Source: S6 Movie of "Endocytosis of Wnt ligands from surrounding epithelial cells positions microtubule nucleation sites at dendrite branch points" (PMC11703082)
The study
The authors image ddaE sensory neurons in living Drosophila larvae and ask how signals from surrounding cells, and endocytosis in the dendrite, relate to microtubule nucleation in dendrites.

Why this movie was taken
It is a photobleaching (FRAP) test of clathrin exchange. The neurons express GFP-tagged clathrin light chain (GFP-Clc), shown in inverted greyscale, so darker means more GFP. Left panel: control (shi-ts1/+, one normal copy of the dynamin gene). Right panel: shi-ts1 male larva carrying only the temperature-sensitive dynamin allele, which blocks vesicle scission when warm. Both were kept at 37°C for 45 min beforehand and imaged with a heated objective. In each panel one GFP-Clc spot at a dendrite branch point is bleached; the labels 'pre-bleach' and 'post-bleach' mark the stage, and an arrow denotes the bleaching event. The printed clock runs from 00:00 to 01:20 (min:s). Scale bars 3 µm.

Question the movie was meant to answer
What happens to GFP-Clc fluorescence at the bleached spot over time in each genotype, and do the two differ?

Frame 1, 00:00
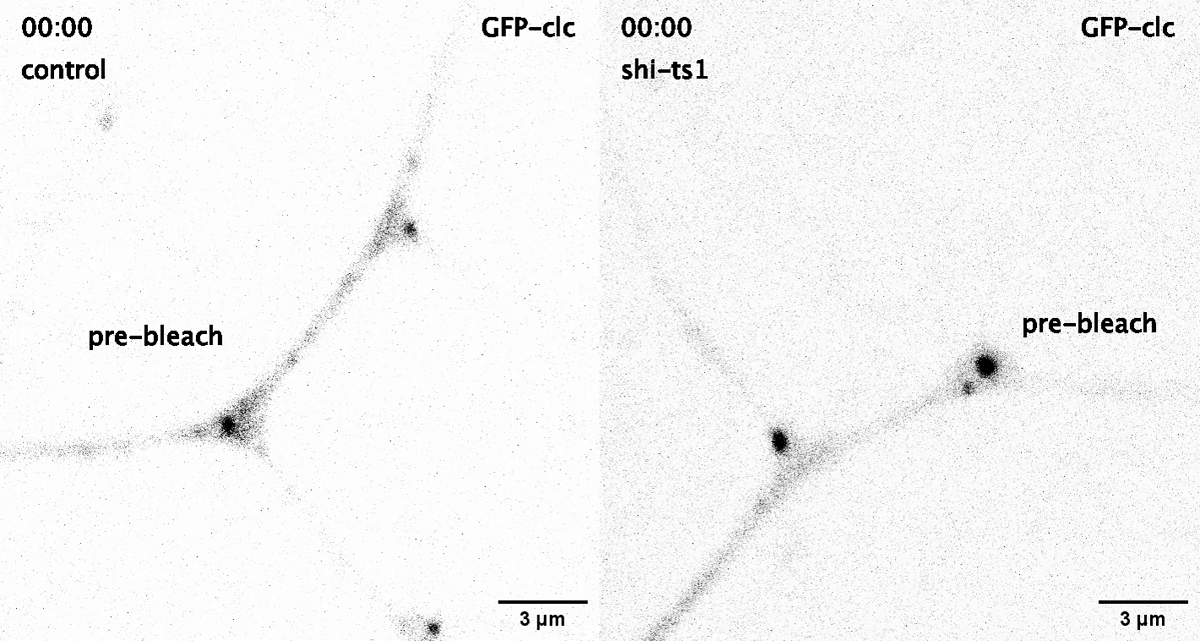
These ddaE neurons concentrate clathrin at their dendrite branch points, where endocytic sites appear to cluster. Clathrin light chain binds heavy chain in three-legged triskelia, which assemble into a lattice on the membrane as it curves into a pit. Dynamin, encoded by *shibire*, then cuts the pit's neck, and in other cells Hsc70 and auxilin strip the coat from the freed vesicle, returning triskelia to the cytosol. Clathrin can also swap in and out of a coat still attached to the membrane, so bleaching one spot asks whether its clathrin keeps exchanging with the soluble pool when scission is blocked.

Before bleaching, after 45 min at 37°C, both neurons hold GFP-Clc in two pools: a faint signal along the dendrite, probably mostly soluble triskelia, and compact spots at branch points. The control target is a dense spot about 0.7 µm wide within a fairly strong diffuse pool, and is stronger than its neuron's other spots. The shi-ts1 target is somewhat larger, about 0.85 µm, with a small spot beside it; the spot at the next shi-ts1 branch point is about as wide as the control's but denser. Both shi-ts1 spots stand out more from a weaker shaft signal. This would fit arrested pits piling up and drawing clathrin from the cytosol, though differences in expression or display contrast could contribute, and the densest cores are at the display limit. Each spot probably contains many coated structures. Exchange cannot be judged yet.

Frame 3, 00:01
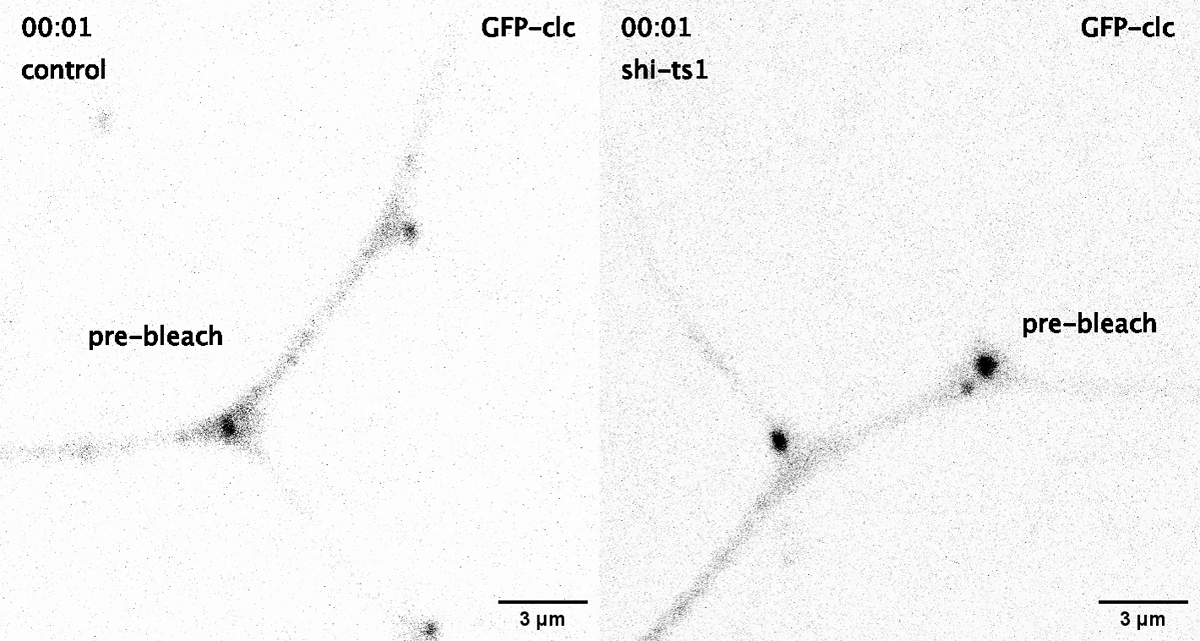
Neither neuron visibly changes its clathrin distribution during this last second or so before bleaching. The branch-point spots keep their place and roughly their strength in both genotypes, including the small companion beside the shi-ts1 target. The faint GFP-Clc along the control dendrite and around its junctions varies slightly, as expected from a dim, probably soluble pool, but no more than the frame-to-frame noise.

This steadiness sets the baseline without showing whether the clathrin is fixed. A coat trading triskelia with the cytosol at equal rates looks as constant as a frozen one, and in other cells a coated pit takes tens of seconds to form and pinch off, so one second would reveal little turnover even in the control. Bleaching breaks that ambiguity by marking the resident clathrin dark, while the unbleached spots at neighbouring branch points can serve as references for focus drift and imaging-related fading.

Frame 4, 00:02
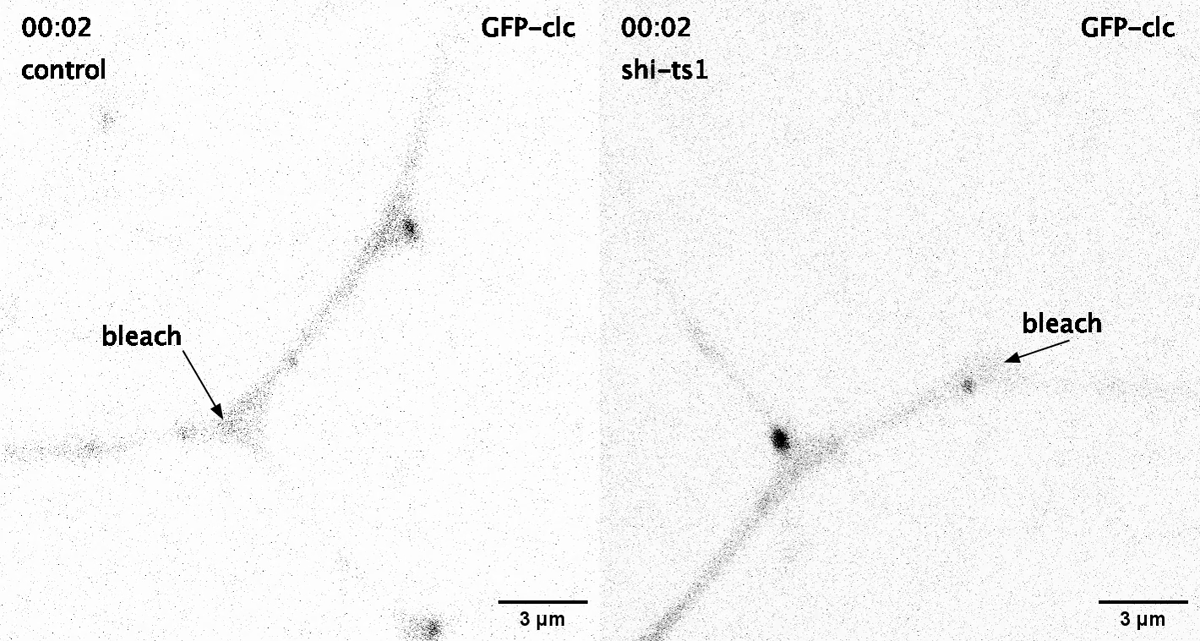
The laser has destroyed the GFP on clathrin held at one branch point in each neuron, and both targeted spots drop out of view within about a second. The coats themselves are presumably still there, built from triskelia that no longer fluoresce, so any returning spot must come from unbleached clathrin joining old or new coats.

A faint haze of GFP-Clc still fills the bleached control junction, and a weaker one remains at the shi-ts1 junction. Either the bleach largely spared this pool or mobile triskelia diffused back in from the dendrite, which over a micrometre could take under a second. Dark, bound clathrin thus sits beside a fluorescent supply in both genotypes.

Bleaching was local: the small shi-ts1 companion and the spots at neighbouring branch points persist, so focus loss cannot explain the disappearance. Neither target has visibly re-formed, and it is too early to compare exchange.

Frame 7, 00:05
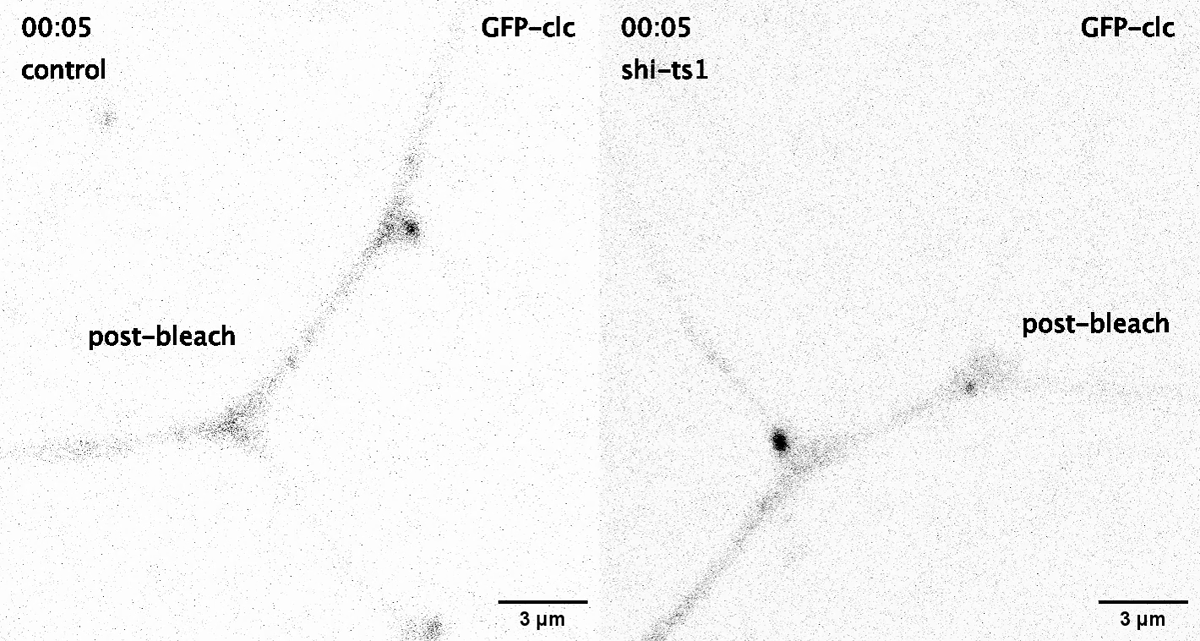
Soluble clathrin is flowing back into the bleached shi-ts1 branch point faster than it is being built into coats. The GFP-Clc haze there thickens within about a second and then holds through 00:05, filling the junction without gathering into a compact spot. This favours the second option in my last note: the bleach also dimmed some of the mobile pool, and unbleached triskelia diffused in from the dendrite. Diffusion in the cytosol does not need dynamin, so this refilling says little about scission.

In the control, the haze is slightly denser where the spot had been. This may be the first fluorescent triskelia joining coats there, but it is barely above the noise and could equally be soluble protein in a thicker part of the junction.

The dense shi-ts1 spot at the neighbouring branch point and the small companion persist. Both bleached sites now have fluorescent clathrin within reach, so a spot that stays missing would point to slow coat exchange rather than lack of supply.

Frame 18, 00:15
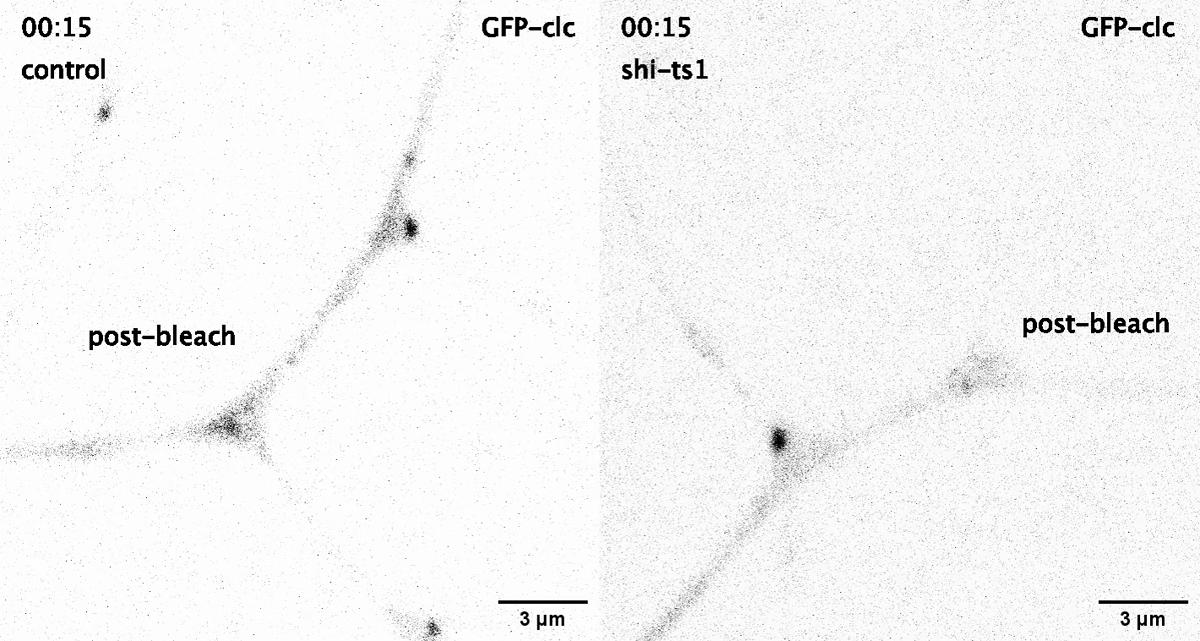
Clathrin is rejoining coats at the control branch point. From the slight density in my last note, GFP-Clc gathers into a compact spot at the old site by about 00:11, while the unbleached spot at the next junction hardly changes. Its strength then wavers, and it remains weaker than that neighbour, so recovery is partial. By 00:15 the control's unbleached spots also sharpen, probably from focus, so I rest the case on the earlier frames. Within about ten seconds, unbleached triskelia have either replaced dark ones in existing coats or built new pits at the same site; these cannot be told apart here.

The shi-ts1 junction still holds only diffuse GFP-Clc, with no spot re-formed at the target. The dense neighbour persists, though the small companion has dimmed, perhaps through focus. Fluorescent clathrin is within reach, so poor incorporation is the likelier limit, although this cytosolic pool looks sparser than the control's. Arrested pits probably keep their old triskelia and occupy the site.

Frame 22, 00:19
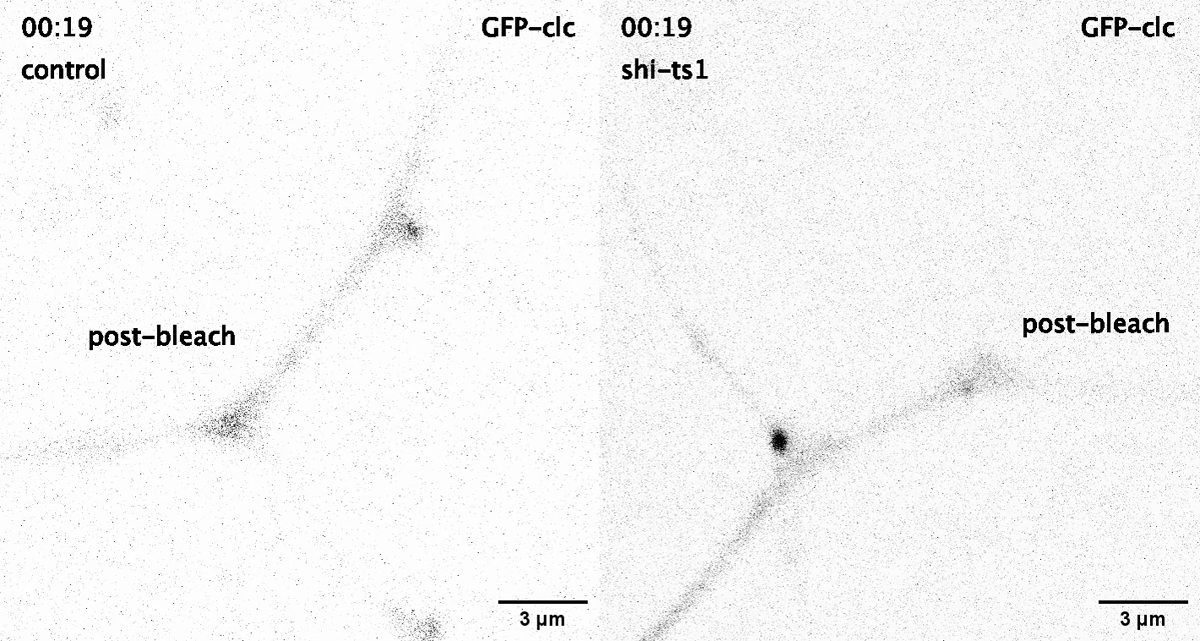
Control coats keep the fluorescent clathrin they have regained: from 00:16 to 00:18 the bleached branch point holds a compact GFP-Clc spot at its old site, as expected if unbleached triskelia are now bound in a lattice rather than drifting through a thick part of the junction. It gains little over these seconds, so the fast phase of recovery may already be slowing, though focus makes this hard to judge. The blurring at 00:19 is not coat disassembly, because the unbleached spots at other control branch points fade and spread at the same moment, which points to focal drift.

The shi-ts1 target still lacks a spot. Diffuse clathrin fills its junction, the faint companion remains at the edge, and the dense neighbour stays compact, so lost focus is unlikely to be hiding a recovered spot. About 17 seconds after bleaching, the genotypes differ in the way expected if coats without dynamin function hold their old clathrin, but slower exchange remains possible.

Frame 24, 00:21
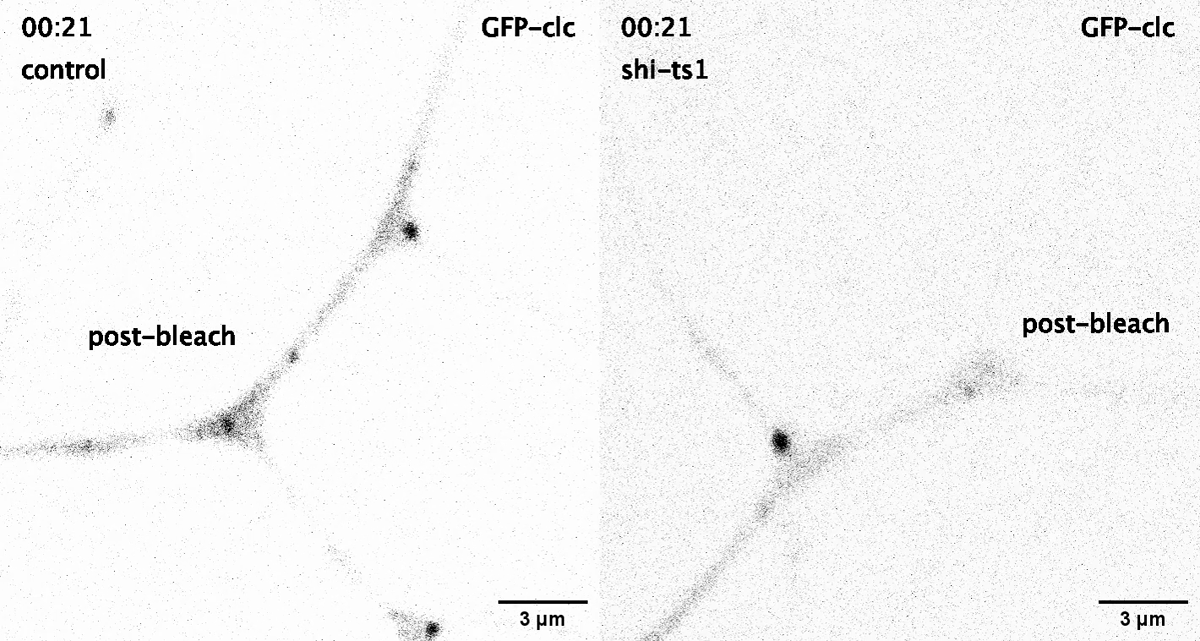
The control coats kept their regained clathrin through the blur at 00:19. By 00:21 the bleached branch point again shows a compact GFP-Clc spot at its old site. The unbleached neighbour sharpens first, at 00:20, so focus is returning unevenly across the dendrite; this supports drift rather than coat loss, and the stronger spot cannot be read as two seconds of new assembly. Even in better focus it remains weaker than that neighbour, although before bleaching it was the stronger of the two, so dark triskelia have been only partly replaced.

Small GFP-Clc puncta along the control shafts also show more clearly. One, about 3 µm from the bleached junction along the shaft to the upper branch point, has been faintly there since before the bleach. They are probably minor coated pits or clathrin-bearing vesicles or endosomes brought into better focus; nothing shows them moving to or from the junction.

The shi-ts1 target still has only diffuse clathrin and its faint companion, while the dense neighbour stays sharp. Nineteen seconds after bleaching, its coats still show no detectable uptake of fluorescent clathrin.

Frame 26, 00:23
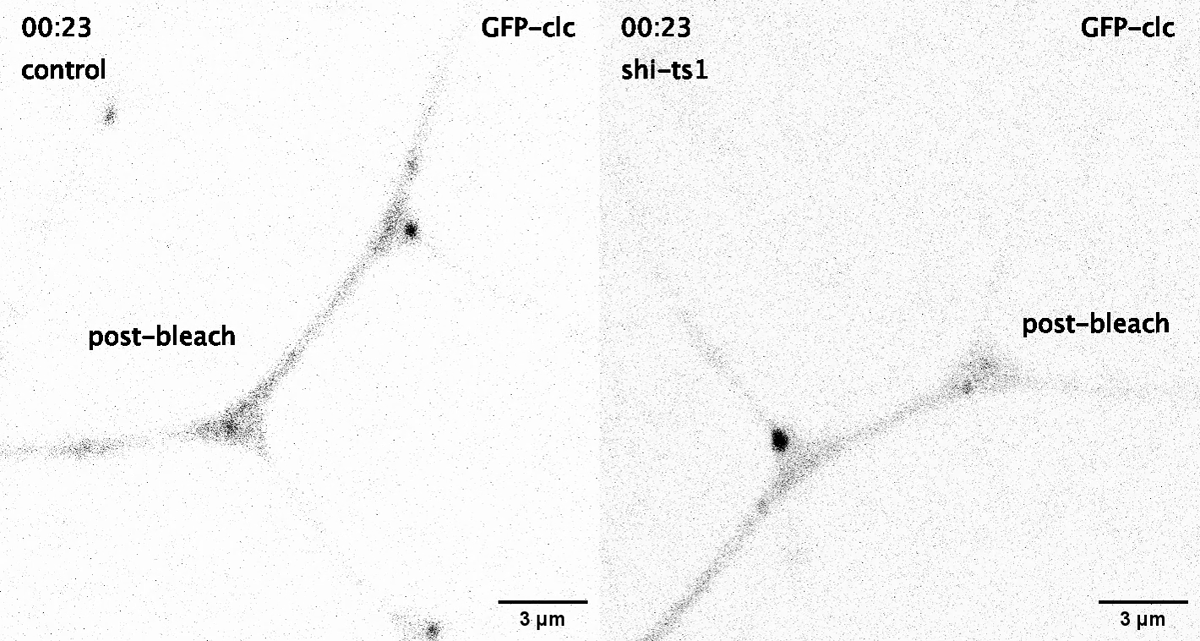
The two genotypes still differ, and neither bleached site gains clathrin that can be separated from noise. In the control, the regained GFP-Clc spot weakens from 00:21 to 00:23 but stays just denser than the haze around it. Some coats there may have pinched off and shed their triskelia, which dynamin would permit. Focus is an equally good explanation, because the shaft punctum beyond the junction fades too and the lower unbleached spot dims slightly, although the upper neighbour stays compact. Recovery has therefore not visibly progressed since about 00:11, in keeping with an early fast phase followed by little further gain.

In the shi-ts1 neuron, diffuse clathrin looks slightly stronger along the dendrite and in both junctions. The dense unbleached spot darkens as well, so this is more likely a better focal plane than new supply. Even so, the target shows only a vague density within its haze, no compact spot, which strengthens the case that its coats take up little fluorescent clathrin 21 seconds after bleaching.

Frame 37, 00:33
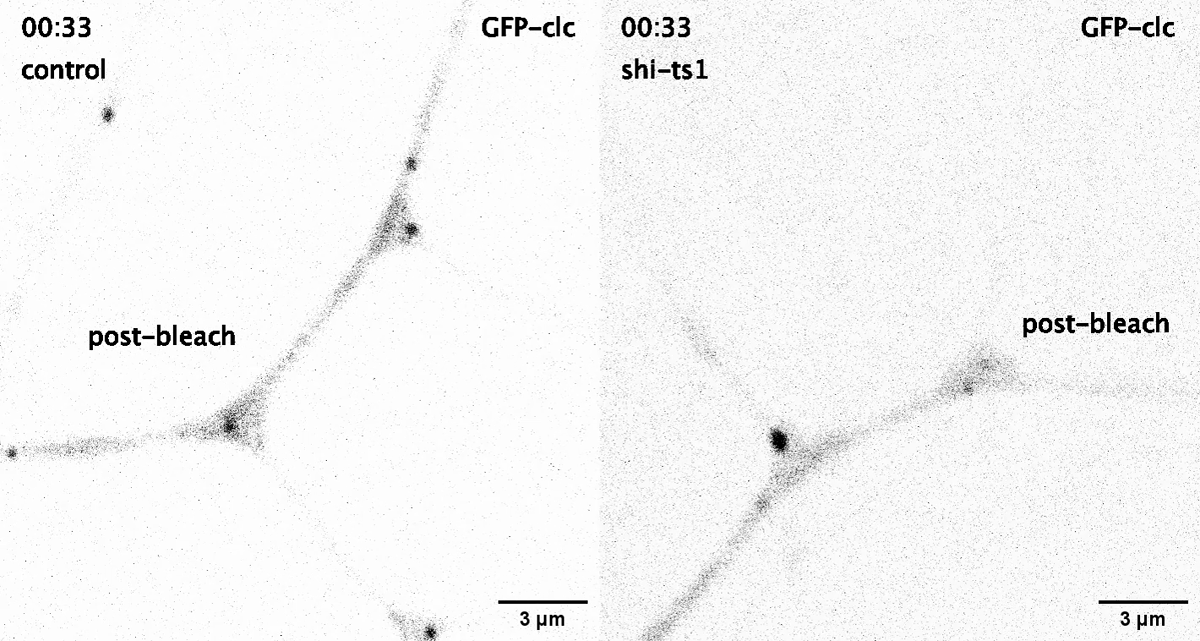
Control coats are holding their regained clathrin and may be adding slightly more. The bleached branch point shows a compact GFP-Clc spot again by 00:25–00:26 and keeps it at the same site through 00:33. That quick return favours focus or noise over vesicle release as the cause of the dip at 00:23. By 00:33 the spot looks about as strong as the upper neighbour, but partly because that neighbour has just weakened. Its loss could be pits pinching off and uncoating, or a tilt in focus, since the punctum on the shaft above it has been sharpening. The near match therefore does not show full recovery: the target was the stronger spot before bleaching and its dense core now covers less than half its former area. At 00:33 a bright punctum also comes into view on the far shaft, about 7 µm from the junction, probably a clathrin-bearing vesicle or endosome.

In the shi-ts1 neuron, diffuse clathrin still dominates the target, but a faint density begins to stand out at the old site at about 00:32–00:33. The companion sharpens at the same moment, so focus contributes, yet haze elsewhere in the junction shows no such peak. Some 30 seconds after bleaching, a little fluorescent clathrin may be joining coats there, far more slowly than in the control. This fits arrested pits that retain most of their old clathrin and block new rounds of assembly.

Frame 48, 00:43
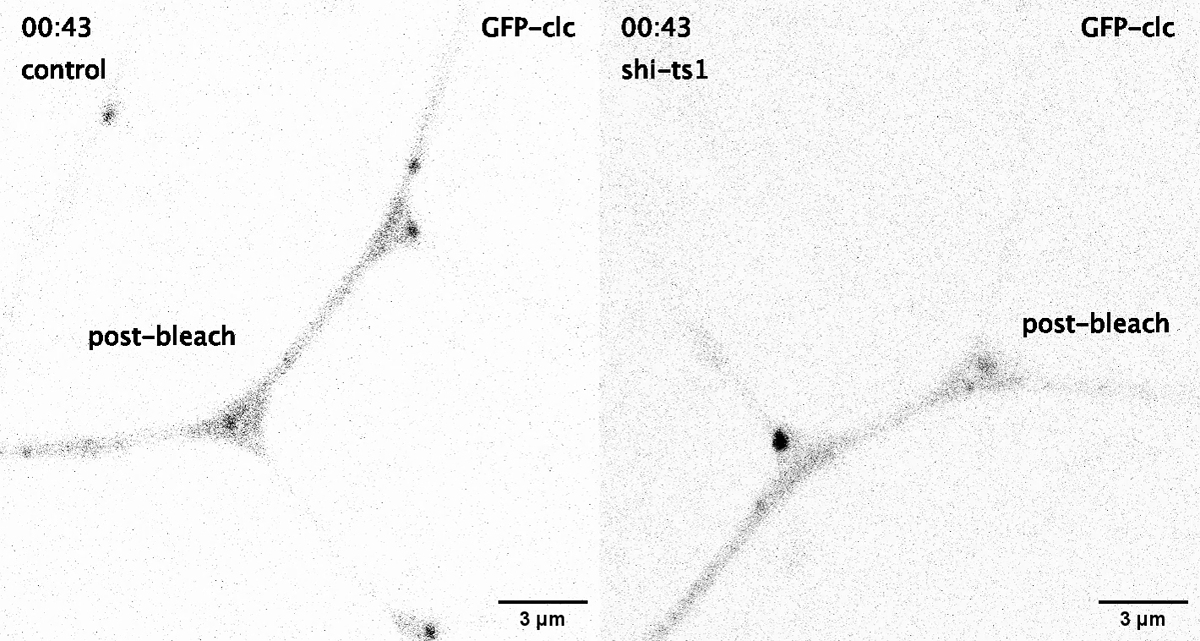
Control coats keep their regained clathrin but show no clear further gain. The bleached branch point holds a compact GFP-Clc spot through 00:37, then blurs at 00:39, partly sharpens by 00:41 and softens again at 00:43. Unbleached control spots also weaken at 00:39 and 00:43, so shifting focus explains this better than a burst of scission and uncoating, although some turnover could be hidden within it.

The punctum on the far control shaft moves about half a micrometre toward the bleached junction between 00:33 and 00:39, then stalls. It may be a clathrin-bearing endosome or vesicle, but it stops nearly 7 µm away, so it does not supply this recovery.

In the shi-ts1 junction the faint density at the old site now persists, standing above the haze in every frame from 00:34 to 00:43 and reaching about the strength of its companion. That persistence makes slow clathrin incorporation likelier than a focus effect, because the companion does not strengthen with it. It remains far weaker than the dense neighbour. About 41 seconds after bleaching, exchange there looks strongly reduced, not absent.

